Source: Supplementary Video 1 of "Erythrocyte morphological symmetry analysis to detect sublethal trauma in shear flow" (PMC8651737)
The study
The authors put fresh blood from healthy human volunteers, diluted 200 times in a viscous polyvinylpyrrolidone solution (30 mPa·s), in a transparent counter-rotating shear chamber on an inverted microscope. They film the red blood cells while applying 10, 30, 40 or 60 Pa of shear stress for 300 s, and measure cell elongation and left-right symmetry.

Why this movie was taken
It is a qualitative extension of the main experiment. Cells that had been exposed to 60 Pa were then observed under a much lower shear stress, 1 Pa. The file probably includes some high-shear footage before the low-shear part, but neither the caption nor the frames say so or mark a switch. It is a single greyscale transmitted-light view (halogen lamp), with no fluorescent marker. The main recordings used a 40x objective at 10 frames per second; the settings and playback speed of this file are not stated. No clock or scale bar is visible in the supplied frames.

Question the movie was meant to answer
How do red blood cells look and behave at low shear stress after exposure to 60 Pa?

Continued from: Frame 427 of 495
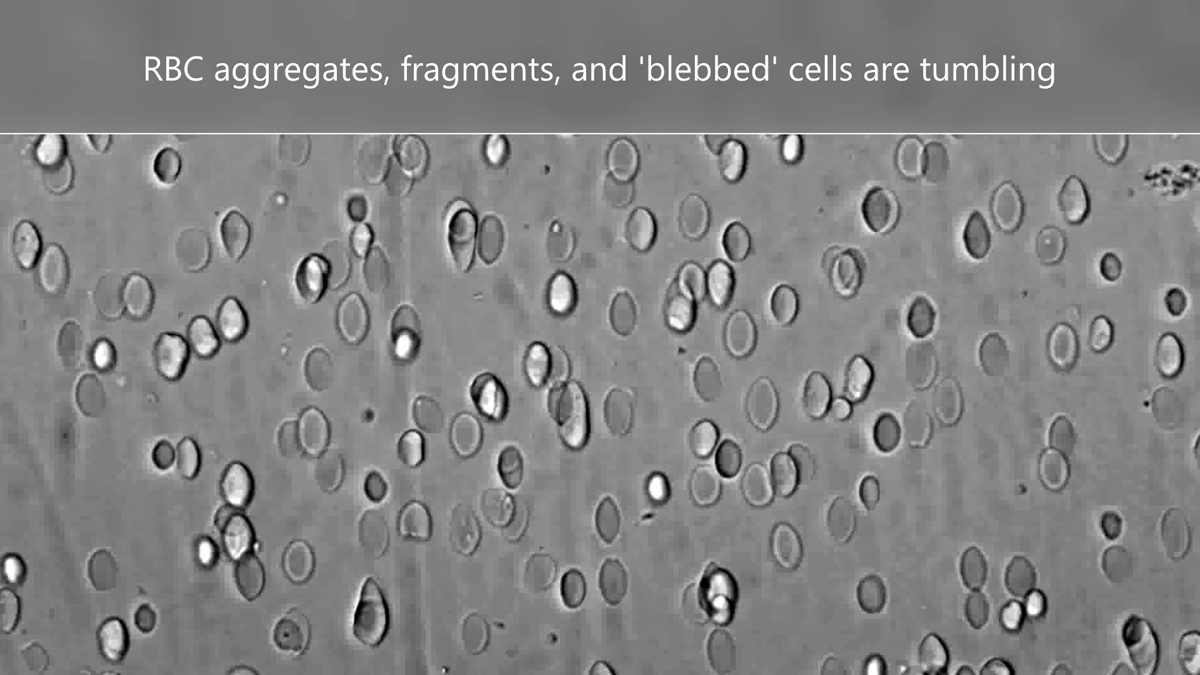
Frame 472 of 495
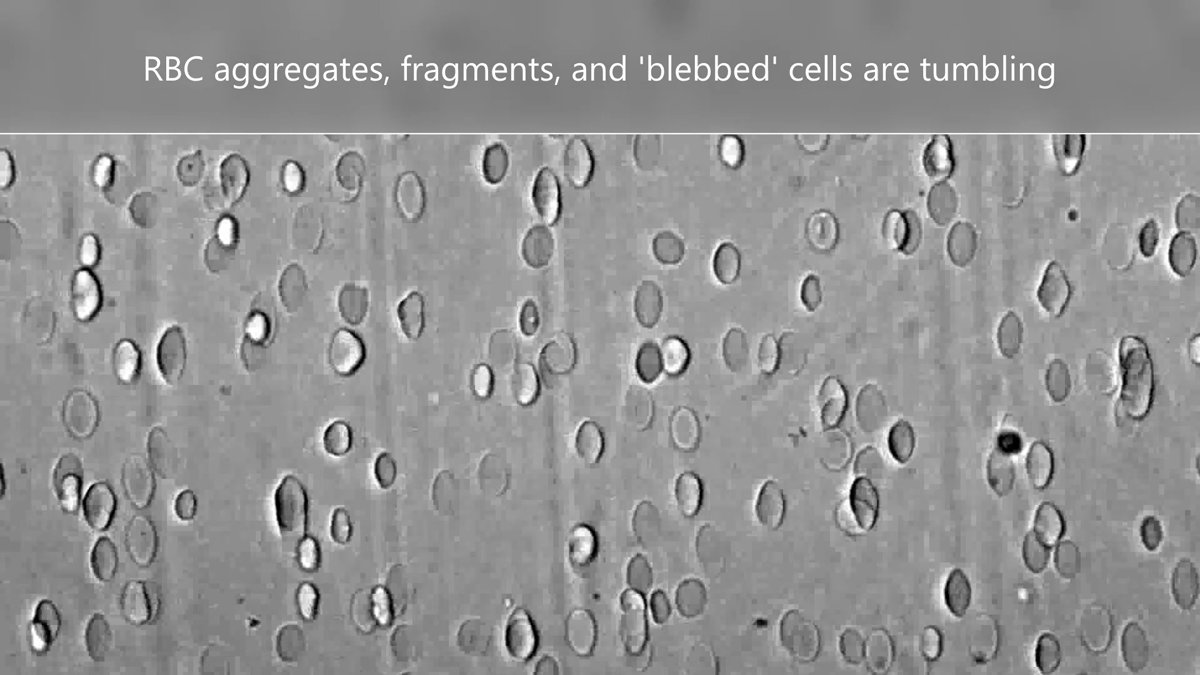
Ordinary red cells repeatedly relax toward round forms and lengthen again, ending as smooth, aligned ovals. Cells in different parts of the view lengthen together. Since the new field began, images with longer cells also tend to show a wider spread of drift between cells at different heights. Both fit fluctuating shear: faster flow pulls harder, and the skeleton recoils when it slackens. The link is only moderate, and focus also varies.

The misfits behave differently. One tentatively followed cell goes from oblique to crosswise, then to nearly round while its neighbours lengthen, and a dark, notched body also briefly lies across the flow. Crosswise views mean that a body has left the orientation in which the flow holds soft cells, so these are probably stiff or joined bodies turning as wholes out of the plane of shear, but no full turn is traced. Another body, small and dark, stays short and aligned, so it may be a fragment or a stiff cell.

The large teardrop cell, probably the same one, becomes oval, blocky, pointed and then blunt-ended without leaving the flow axis, and it never shortens to a round outline as an end-over-end turner would. That fits uneven stretching or rolling of a folded or joined cell better than tumbling.

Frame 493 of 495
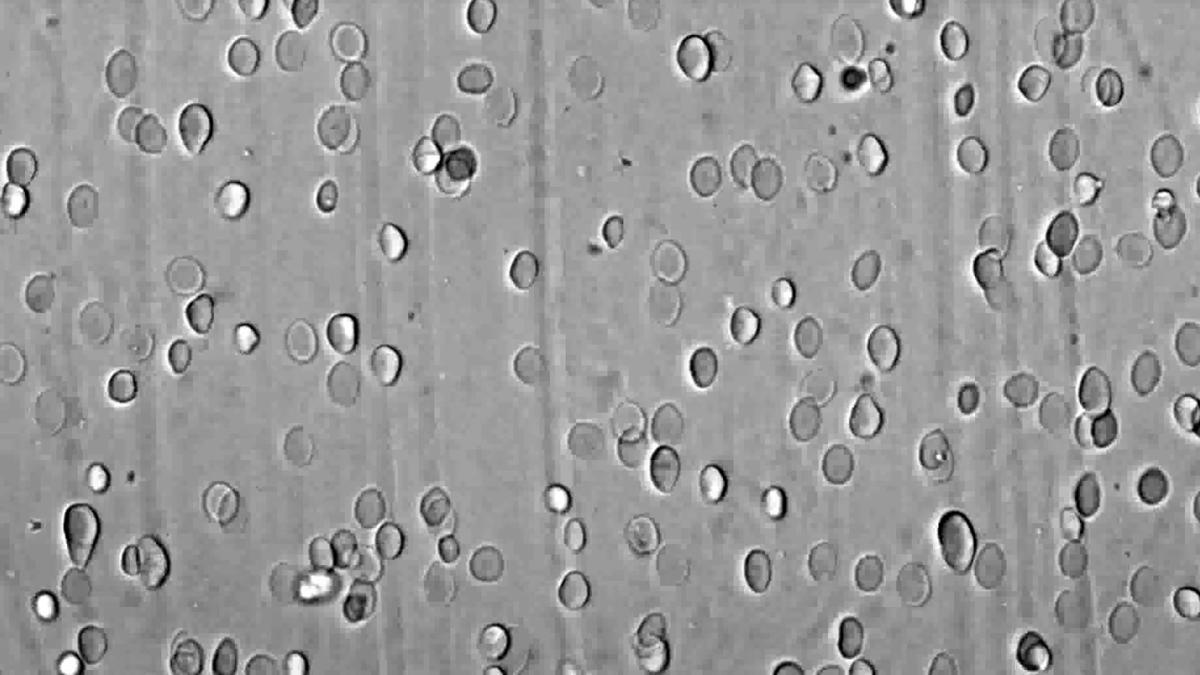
Two misshapen bodies turn clearly among ordinary red cells that stay smooth and aligned. One angular cell, tentatively followed, goes from a lengthwise diamond to a short, crosswise heart, back to a diamond, then through a rounder, notched form to a teardrop. That repeated shortening along the flow fits an end-over-end tumble seen along the velocity gradient. A bright, two-lobed body, probably an aggregate, lies across the flow, turns nearly lengthwise, then lies crosswise again, so it probably turns in a tilted orbit rather than in the plane of shear alone. Such reorientation fits bodies whose membrane cannot circulate, so shear torque turns them whole. The large teardrop cell instead keeps its axis and most of its length, and its tail narrows as if stretched unevenly.

Many ordinary cells lengthen and then end rounder, which fits intact skeletal recoil under fluctuating shear.

Two cells end with bright knobs, possible blebs or overlapping particles. Most cells thus remain deformable after 60 Pa, but nothing here shows that shear created the misfits.

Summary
A red cell is a haemoglobin solution inside a lipid bilayer anchored to an elastic spectrin skeleton. Viscous traction stretches it, and the skeleton pulls it back. With no clock visible, times are frame numbers; a new image appears about every three frames, about 0.1 s if the caption's 4 s is right. Under 60 Pa (frames 1 to 124), successive sets of cells held a steady state, mostly pointed spindles on one axis, with some lopsided, pinched or round cells. At frame 125, in a single image step, they became short, mostly smooth ovals. Many cells then folded or cupped (about frames 128 to 143), and by about frame 160 most were smooth again. At 1 Pa (to frame 300) this mild stretch persisted, while some misshapen bodies shortened and lengthened along the flow in a regular cycle, as tumbling bodies seen along the velocity gradient would. From frame 301, probably a new field or recording at low stress, most cells remained aligned ovals whose average length rose and fell. A misshapen minority turned or leaned across the flow. Membrane circulation (tank-treading), expected for healthy cells above about 0.2 Pa in a similarly viscous medium (PMC8767062), was never directly visible.

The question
The movie answers this partly. After 60 Pa, most cells at 1 Pa are smooth, aligned ovals, so they still recoil and stretch. A minority are notched, two-lobed, teardrop-shaped, small or possibly blebbed. The caption in the last part says that aggregates, fragments and "blebbed" cells tumble. The frames support tumbling for several misshapen or joined bodies: a pinched one whose length cycled about every 0.3 s (frames 206 to 254), a large probable pair (281 to 299), a lobed aggregate (307 to 349), and two bodies near the end. One cell kept a small round satellite on its flank for eight images (278 to 299), the best bleb candidate. No bleb or fragment is seen forming. Without unsheared cells at 1 Pa, and with odd cells already present at frame 1, the movie cannot show that 60 Pa caused these forms.

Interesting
1. Many cells folded or cupped just after the stress fell, but folding peaked a few tenths of a second after the recoil, not during it. Cells may buckle while reorienting in weak or briefly unsteady flow; delayed buckling of spare membrane is the alternative. I am fairly sure of the order, unsure of the cause. Test: track single cells at high speed with rotor speed recorded, comparing abrupt with gradual stress drops, including from lower stresses.

2. Average elongation rose and fell together across the field after frame 301, and cells were longer when drift speeds were more spread out. Fluctuating shear could pace stretch and recoil; synchronised swinging is less likely. I am sure of the pattern and moderately sure of the cause; focus changes weaken it. Test: record rotor speed with cell length, and add tracer beads.

3. A large teardrop cell, probably the same one (frames 427 to 493), kept its axis and never shortened to a round outline, unlike the tumbling misfits. A folded or joined cell, or one with local skeletal weakness, might still yield to flow. Confidence is low. Test: label membrane and spectrin, attach a bead to reveal membrane circulation, and compare with unsheared cells.

